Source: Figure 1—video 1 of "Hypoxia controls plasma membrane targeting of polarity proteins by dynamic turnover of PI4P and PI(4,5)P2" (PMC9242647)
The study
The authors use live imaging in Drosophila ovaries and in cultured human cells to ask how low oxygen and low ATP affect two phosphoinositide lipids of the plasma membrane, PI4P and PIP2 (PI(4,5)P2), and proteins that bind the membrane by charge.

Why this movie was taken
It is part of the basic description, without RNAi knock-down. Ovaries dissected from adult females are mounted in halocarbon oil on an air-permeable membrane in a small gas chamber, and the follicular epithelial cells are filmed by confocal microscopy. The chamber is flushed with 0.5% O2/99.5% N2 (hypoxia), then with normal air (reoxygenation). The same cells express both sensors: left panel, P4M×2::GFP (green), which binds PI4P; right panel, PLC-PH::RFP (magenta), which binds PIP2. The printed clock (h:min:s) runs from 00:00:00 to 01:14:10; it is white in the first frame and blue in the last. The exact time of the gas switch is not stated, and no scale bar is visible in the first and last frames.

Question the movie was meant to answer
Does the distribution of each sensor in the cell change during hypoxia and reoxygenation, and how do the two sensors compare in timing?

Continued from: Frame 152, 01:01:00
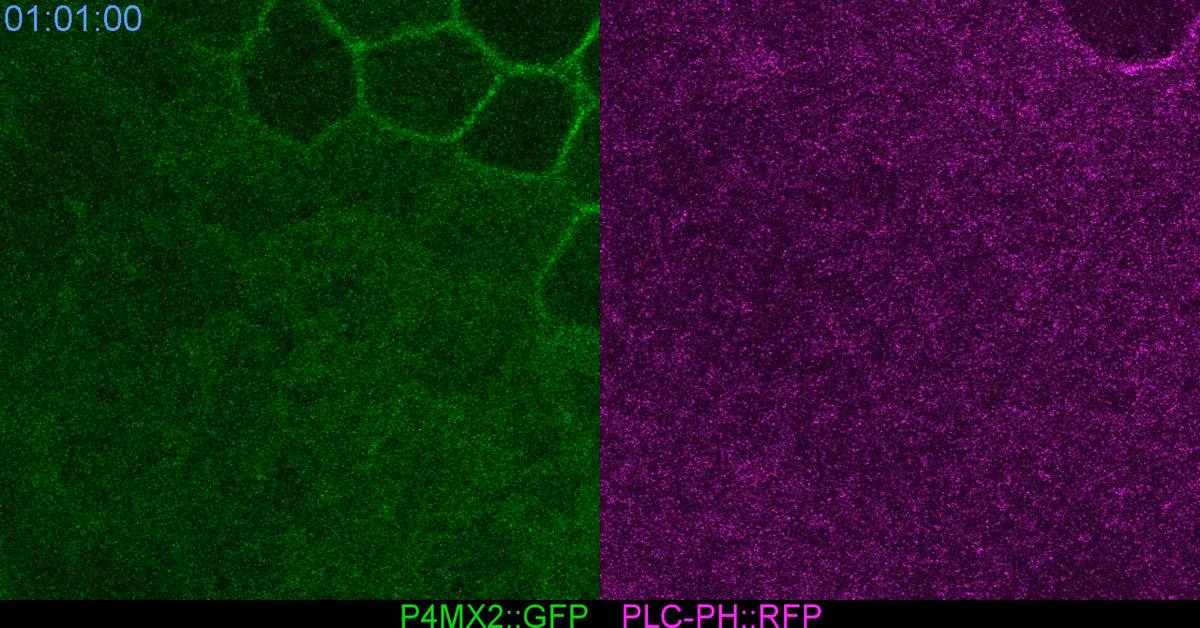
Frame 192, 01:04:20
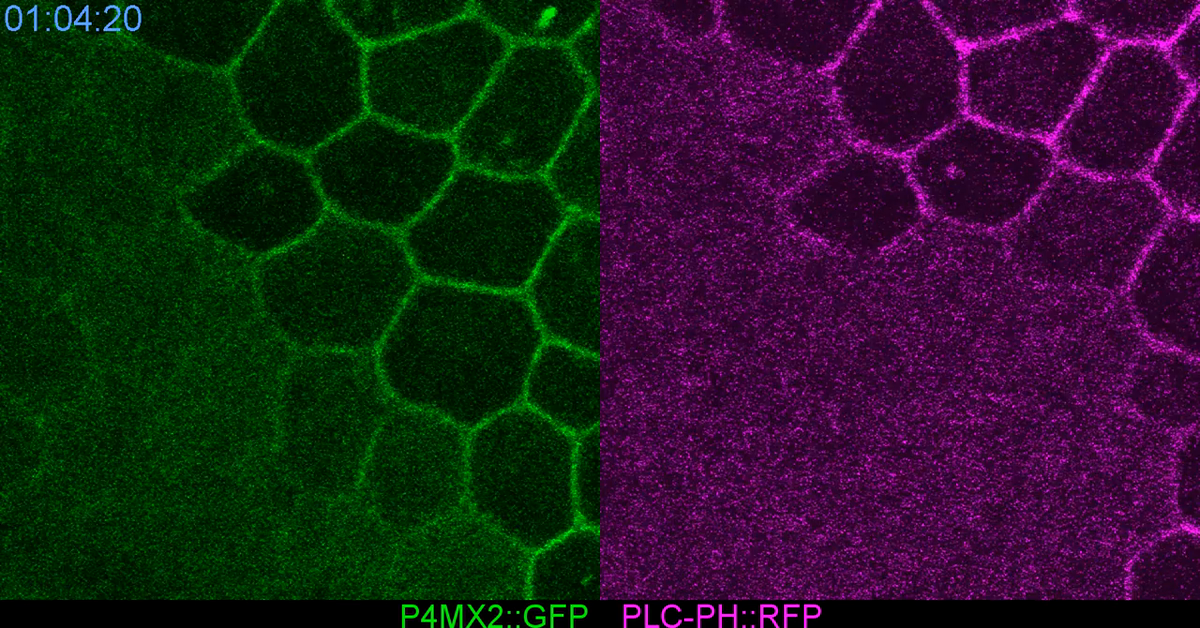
The follicle cells are rebuilding both lipids in a wave that moves cell by cell across the sheet, with PIP2 following PI4P. P4M×2::GFP borders spread from the first small group to several rows of neighbours by 01:04:20, while PLC-PH::RFP borders lag by a row or more. One cell just behind the early group has a clear PI4P outline by 01:02:00 but a well-formed PIP2 outline only at 01:03:10–01:03:40. The lag thus repeats in many cells, supporting PI4P as the substrate for renewed PIP2 synthesis, although sensor affinity could still contribute.

Within each cell, the interior darkens as the border brightens, as expected when one shared cytosolic sensor pool is recaptured. Borders facing unrecovered cells look weaker, probably because only one of the two apposed membranes has regained lipid. The advancing front fits oxygen or ATP recovering progressively across the tissue, with each cell switching separately.

A bright P4M×2::GFP punctum and a few faint ones appear in recovered cells, perhaps the first return of organelle PI4P. One PLC-PH::RFP internal spot is of uncertain identity.

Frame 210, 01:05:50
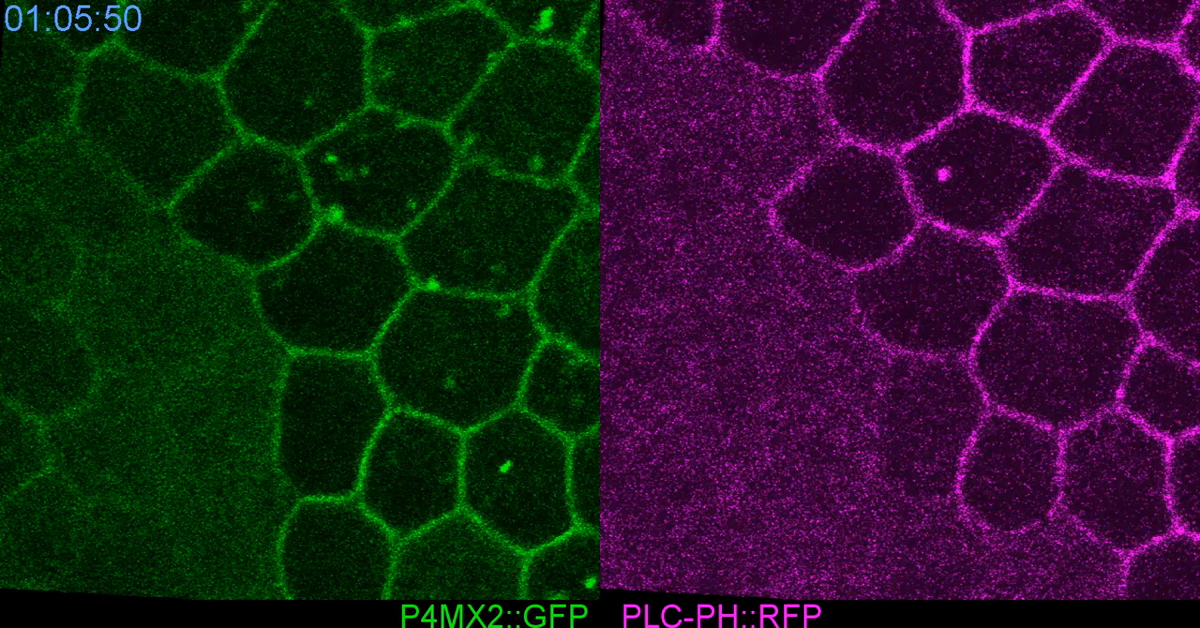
The follicle cells behind the front now rebuild PI4P on their organelles, in these cells the last pool to return. P4M×2::GFP puncta were sparse at 01:04:20. By 01:05:20–01:05:50 several stand out in one early-recovering cell that had already regained PIP2 borders, and others light up in its neighbours. In this early group recovery therefore broadly reverses the loss: plasma-membrane PI4P, then PIP2, then organelle PI4P. Perhaps organelle PI4-kinases need more ATP than PI4KIIIα, though sensor capture by the plasma membrane could delay visible puncta.

Meanwhile both fronts advance. One cell at the edge completes its PI4P outline by about 01:05:00, but its PIP2 outline forms only at 01:05:30–01:05:50. The next cell along the edge has clear PI4P borders and barely detectable PIP2, supporting the substrate sequence.

Faint PI4P borders also sharpen in cells beyond the still-diffuse zone, without matching PIP2. This second patch fits local oxygen or cell-by-cell ATP recovery better than a signal spreading strictly between neighbours.

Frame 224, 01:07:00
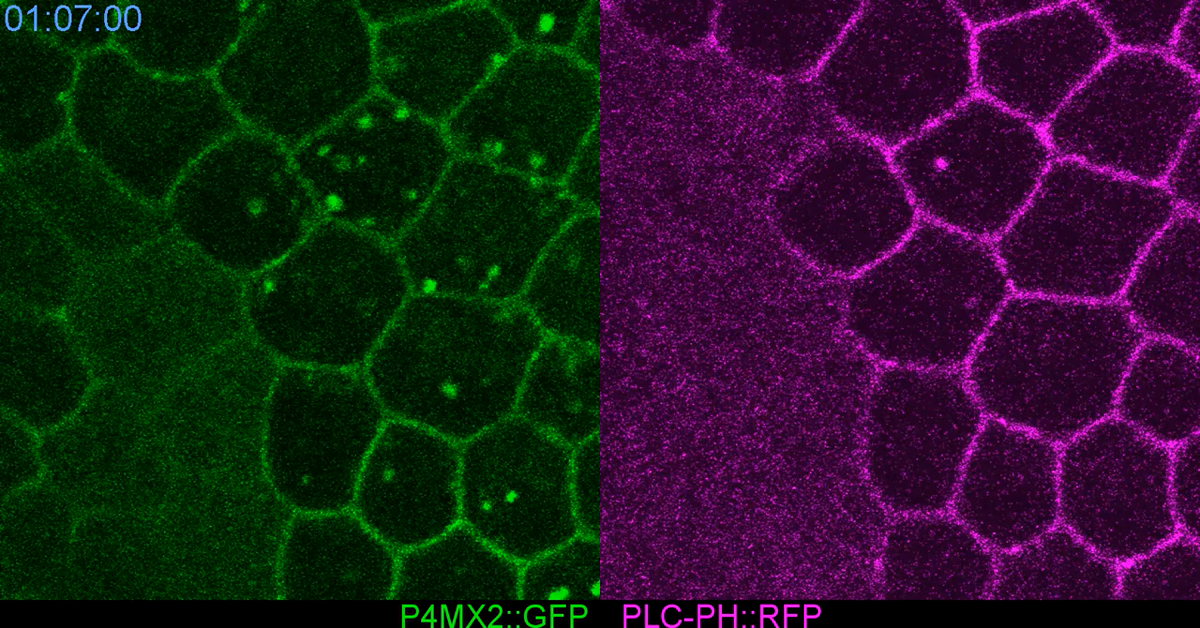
The follicle cells at the front now convert PI4P-positive membranes into PIP2-positive ones, while cells behind them refill their organelles with PI4P. The edge cell that had clear PI4P but barely detectable PIP2 at 01:05:50 gains a recognisable PLC-PH::RFP outline by about 01:06:20, as its interior darkens. The next PI4P-positive cell follows by 01:06:30–01:07:00. These repeats again fit PIP5-kinase acting on renewed PI4P.

P4M×2::GFP puncta multiply and brighten in one early-recovering cell and appear in several others, so organelle PI4P follows PIP2 in this group. P4M×2::GFP borders of the recovered cells meanwhile weaken by up to a fifth, returning toward the baseline pattern. Organelles may recapture sensor from the plasma membrane, but a recovered neighbour with almost no puncta dims as much. Conversion of PI4P to PIP2 could lower border binding in all of them, and a shared focus change may contribute because much of the dimming coincides near 01:06:30.

In the separate patch beyond the diffuse zone, PI4P borders sharpen and interiors darken, still without clear PIP2. The remaining cytosolic-sensor zone is therefore narrowing from both sides, as expected if cells recover ATP at different times.

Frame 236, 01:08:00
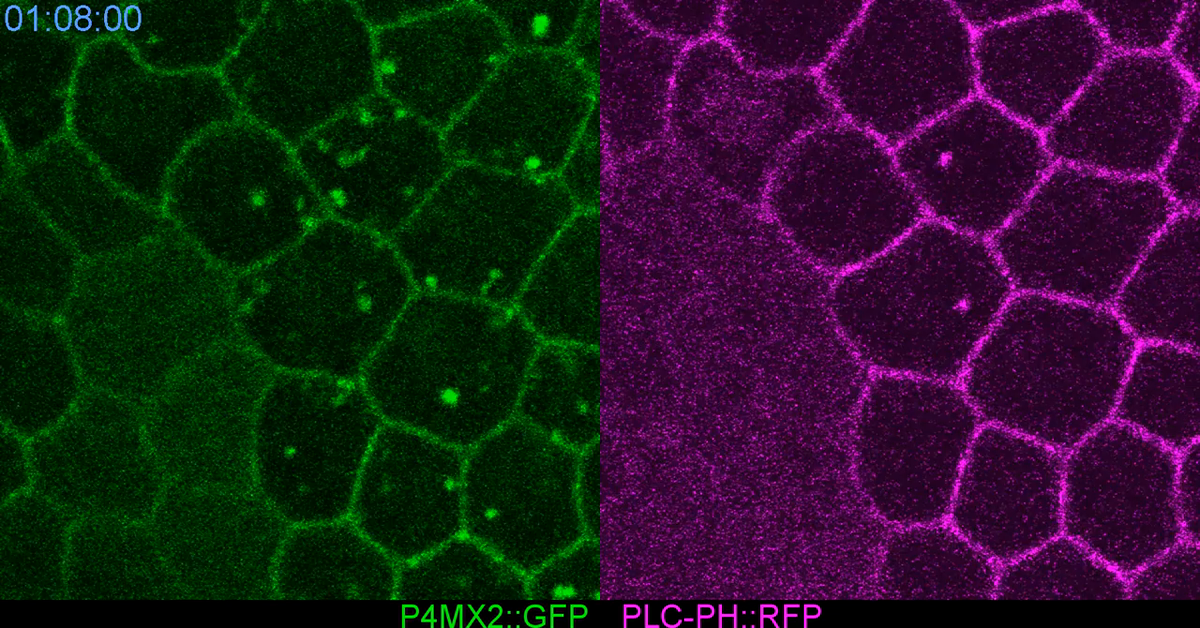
The follicle cells are closing the gap in PI4P recovery, while PIP2 synthesis reaches two more cells. The curved cell at the front, whose PI4P outline was already clear at 01:07:00, shows no distinct PLC-PH::RFP outline until about 01:07:50. By 01:08:00 its border is recognisable but its interior is still hazy, so sensor recapture is only partly complete. Its outer neighbour at the edge of view, which regained PI4P at about the same time, clears its PLC-PH::RFP haze faster.

P4M×2::GFP borders from the far patch now extend toward the main front, leaving only a few cells between them with largely cytosolic sensor. That patch still lacks PIP2 borders despite about three minutes of visible PI4P. PI4P alone is therefore not enough for immediate PIP2 recovery; PIP5-kinase may need more ATP, or PIP2 must pass a higher detection threshold.

Organelle PI4P persists in recovered cells, with some puncta brightening. A PLC-PH::RFP spot, faint at 01:07:00, strengthens by 01:07:30 in one front cell and lies near a P4M×2::GFP punctum, perhaps an endosome carrying both lipids, though a sensor aggregate remains possible.

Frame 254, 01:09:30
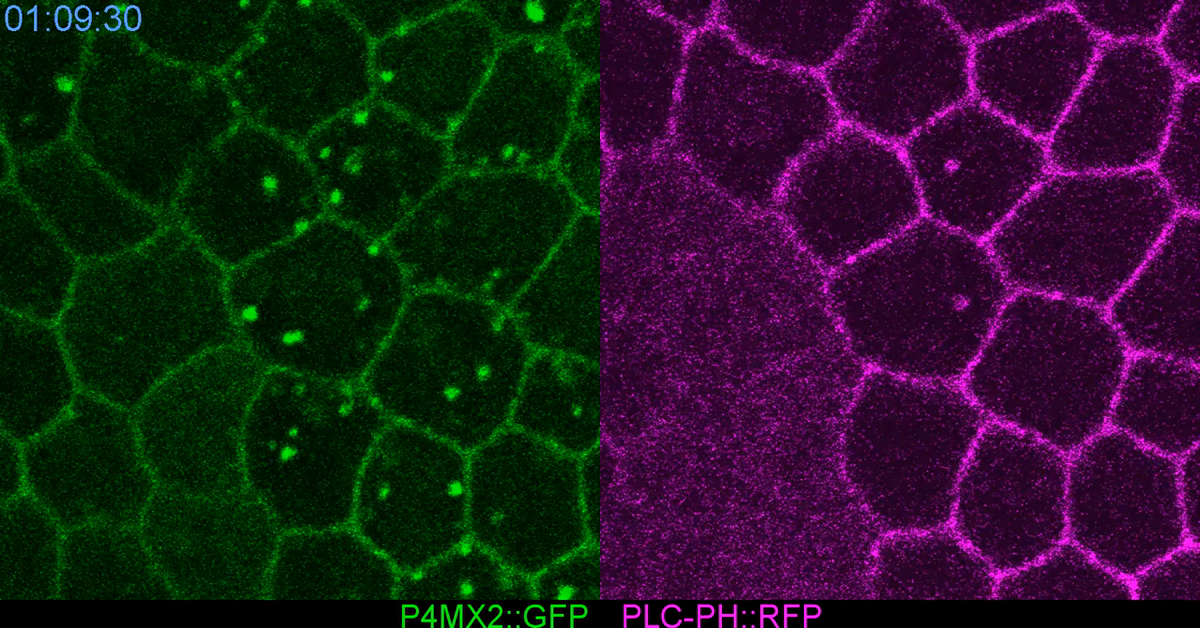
The follicle cells have now restored PI4P at nearly every plasma membrane in view, while PIP2 synthesis lags in the last cells. The two central cells that still had largely cytosolic P4M×2::GFP at 01:08:00 gain continuous outlines by 01:09:30, joining the two recovered patches, although the lower cell's interior remains hazy. In this late zone only one cell of the far patch starts to clear its PLC-PH::RFP haze, around 01:09:20–01:09:30, some four minutes after its PI4P border became clear. The other cells there have no distinct PIP2 outline, so PI4P return is again not immediately followed by detectable PIP2.

The curved front cell nearly completes its PIP2 recovery: its interior darkens progressively and its outline sharpens. Its P4M×2::GFP border meanwhile weakens, with few puncta in view to capture sensor, which favours some conversion of PI4P to PIP2, though a focus shift may contribute.

Organelle PI4P continues to refill behind the front, with puncta brightening in the two front-row cells next to the late zone. The paired PLC-PH::RFP spots persist, but the lower one dims by 01:09:30.

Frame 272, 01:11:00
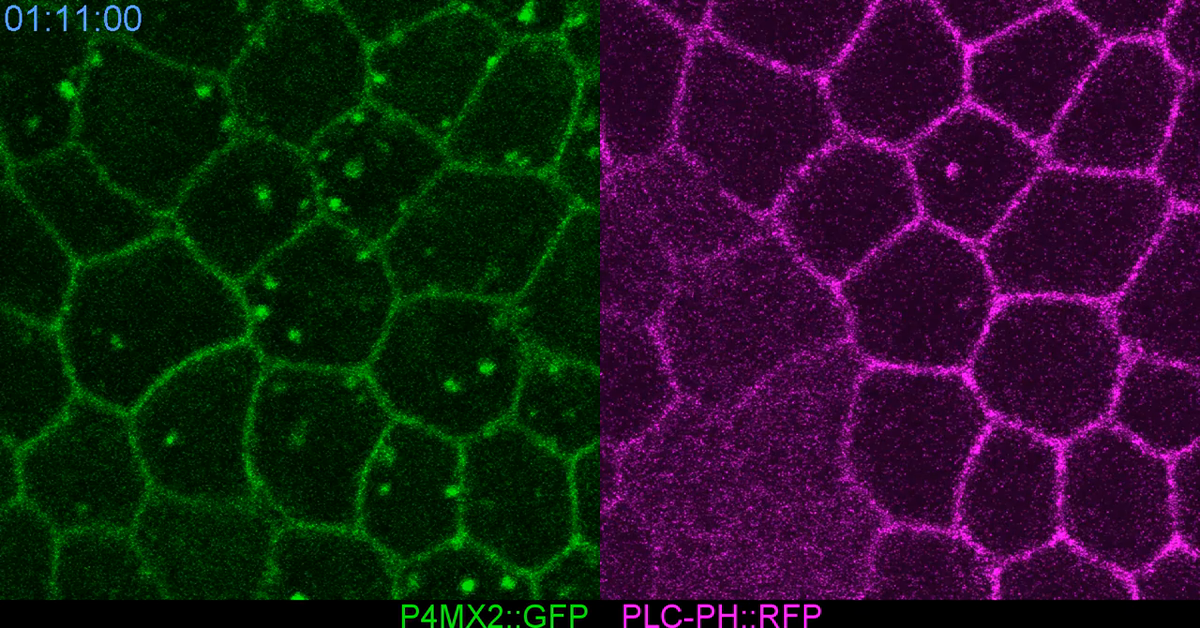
The last follicle cells are now starting to rebuild PIP2, and so the substrate sequence holds in the late zone too. In the far patch a PLC-PH::RFP outline is traceable by 01:09:50, more than four minutes after PI4P borders were visible there, and by 01:11:00 that cell has a firm outline and a dark interior. Around the upper central cell and some neighbours the outlines remain weak and discontinuous over hazy interiors at 01:11:00. PIP5-kinase activity there is probably only beginning to outpace PIP2 breakdown.

The lower central cell clears its cytosolic P4M×2::GFP as its border sharpens. Organelle PI4P also returns here: a punctum appears in the upper central cell by about 01:10:10 and in the lower by 01:10:40, before either has a distinct PIP2 outline. In these cells, unlike the early group, organelle PI4P precedes visible PIP2, so its refilling does not depend on PIP2 recovery.

The lower PLC-PH::RFP spot re-brightens, then nearly vanishes by 01:11:00 along with its P4M×2::GFP partner, consistent with one organelle leaving the optical section or losing both lipids.

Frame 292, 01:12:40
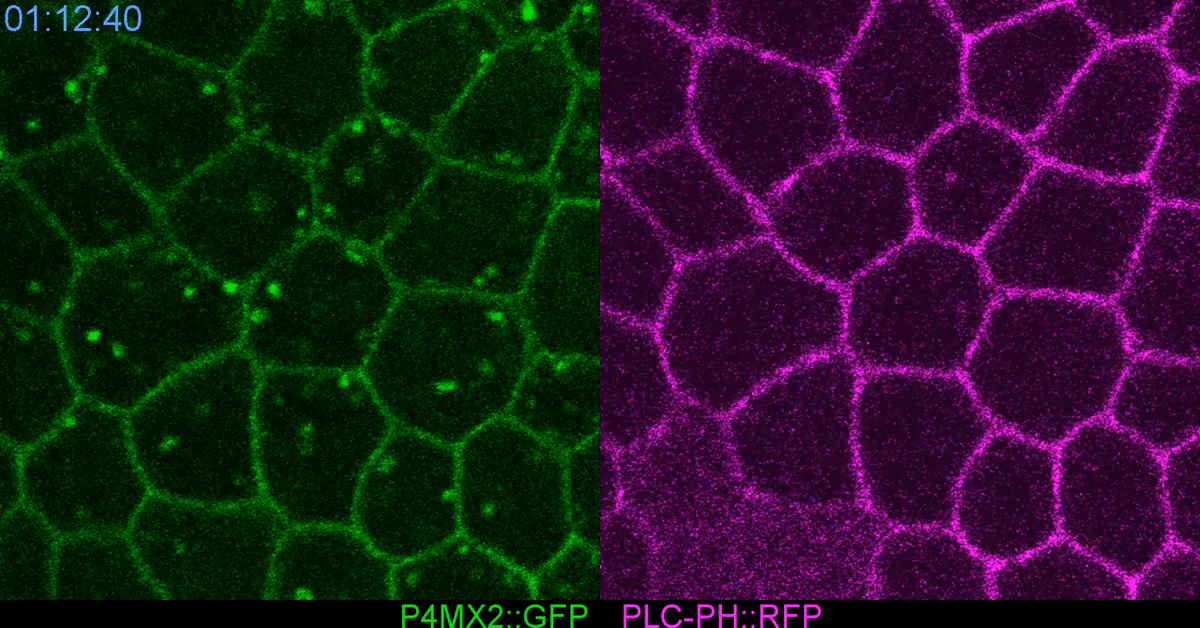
The late-recovering follicle cells now complete PIP2 resynthesis, quickly once it begins. The upper central cell's weak PLC-PH::RFP outline becomes continuous and its interior clears mostly by 01:11:50. The lower central cell follows, with its outline firming from 01:11:30 and its interior dark by 01:12:40. After a lag of minutes behind PI4P, recapture takes only about a minute, which suggests that PIP5-kinase outpaces PIP2 breakdown once a cell's ATP passes some threshold, although sensor affinity could sharpen the transition.

Only the lowest cells of the late zone still hold mostly cytosolic PLC-PH::RFP. One of them clears its P4M×2::GFP haze and sharpens its PI4P border in this interval, so PI4P again leads.

Organelle PI4P keeps refilling: the upper central cell goes from one prominent punctum to several as PIP2 returns. The remaining PLC-PH::RFP spot fades while its P4M×2::GFP partner becomes a dim, ring-like structure, which favours an organelle, possibly an endosome losing PIP2, though movement in depth could contribute.

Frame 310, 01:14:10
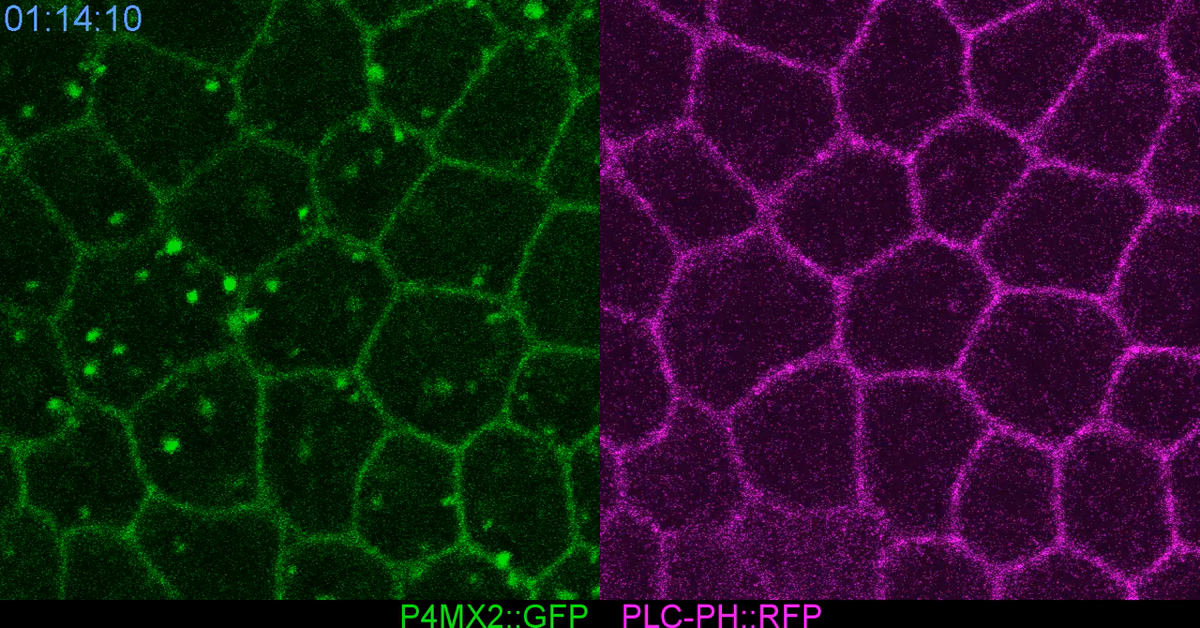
The last follicle cells are now rebuilding PIP2, so recovery is nearly complete across the sheet. In one of the lowest cells, where PI4P borders were already clear, a PLC-PH::RFP outline emerges around 01:13:20 and its interior darkens by 01:14:10. Its neighbour is still hazy with a weak outline, so PIP5-kinase has probably only begun to outpace breakdown there.

Organelle PI4P continues to refill. P4M×2::GFP puncta become more numerous in a large cell behind the late zone and brighten in the cell beside the last ones to recover, approaching the baseline pattern.

PLC-PH::RFP borders look dimmer at 01:14:10, but the recovered interiors do not fill with sensor, so a focus or signal change is likelier than renewed PIP2 loss.

Overall, PI4P and PIP2 loss is reversible, with plasma-membrane PI4P lost last and regained first. This fits different ATP demands for each pool, although ATP itself was not measured here.

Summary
Follicle cells hold PI4P on organelles and at the plasma membrane, and PIP2 mainly at the plasma membrane. In other work, ATP-using lipid kinases maintain these pools against continual breakdown. At 00:00:00 all three pools are present. P4M×2::GFP leaves organelles first, mostly between 00:03:00 and 00:10:00, with nearly half of the punctum signal gone by 00:06:00, while its border signal rises by about a tenth. PLC-PH::RFP border contrast is already lower by 00:10:00–00:16:00, halves by 00:24:00, and the last fragments disappear by 00:46:00. Plasma-membrane P4M×2::GFP falls steadily from about 00:28:00, is halved by about 00:42:00, and leaves only faint outlines at 00:52:00.

After the probable return of air (clock style changes between 00:57:00 and 00:58:00), PI4P borders reappear from 00:59:40, and PIP2 borders follow in each cell as the interiors clear. Organelle PI4P refills mainly from about 01:05:00, after PIP2 in the early cells but before visible PIP2 in some late ones. By 01:14:10 the pattern is nearly restored. Falling and recovering ATP, with PI4P as substrate for PIP2, is the likeliest explanation. ATP was not measured here, although in a companion movie of a cultured human cell an ATP sensor falls in low oxygen and recovers in air.

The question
Yes: both sensors move from membranes to cytosol and back. During hypoxia, organelle PI4P signal goes first (00:03:00–00:10:00), then plasma-membrane PIP2 (half lost by about 00:24:00, gone by 00:46:00), then plasma-membrane PI4P (00:28:00–00:52:00); every cell measured loses PIP2 before plasma-membrane PI4P, by 10–20 minutes. In recovery, plasma-membrane PI4P leads PIP2 in all twenty cells that could be timed, by about one to four minutes (median about 1.5), and by about six in one of the last cells. Both networks are largely restored by 01:14:10.

The movie answers redistribution and relative order clearly for these cells. Delays from each gas switch are only partly answered, because the start of hypoxia is not marked and the return of air is inferred from the clock. Sensor affinity may affect the apparent lags. Companion movies of other ovaries, each with one of the two lipid domains, also show reversible release and cell-by-cell recovery, and the P4M×2::GFP one loses puncta before borders, but one sample with both sensors cannot show how variable the lags are.

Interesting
1. Recovery is cell by cell: at 01:01:00 and 01:08:00, recovered cells directly abut cells with cytosolic sensor, and a second patch recovers separately. Each cell may cross its own ATP threshold, or oxygen may arrive unevenly. The pattern is certain, the cause is not. Test: image an ATP sensor with P4M×2, and block gap junctions.

2. The PI4P-to-PIP2 lag varies several-fold between cells and is longest in the far patch, the curved front cell and one of the last cells, while the central cells that regain PI4P last need only about 1.5 minutes. PI4P alone therefore seems insufficient; PIP5-kinase may need more ATP or another input. I am confident of the lag, less so of its cause. Test: use PIP2 sensors of different affinity, and reduce or overexpress PIP5-kinase (Skittles).

3. PLC-PH::RFP spots appear on or beside P4M×2::GFP puncta in recovering cells (from 01:03:40, and 01:07:30), then fade. They could be endosomes transiently carrying PIP2, but aggregates remain possible; confidence is low. Test: add Rab5, Rab7 and Golgi markers, and a PLC-PH mutant that cannot bind PIP2.

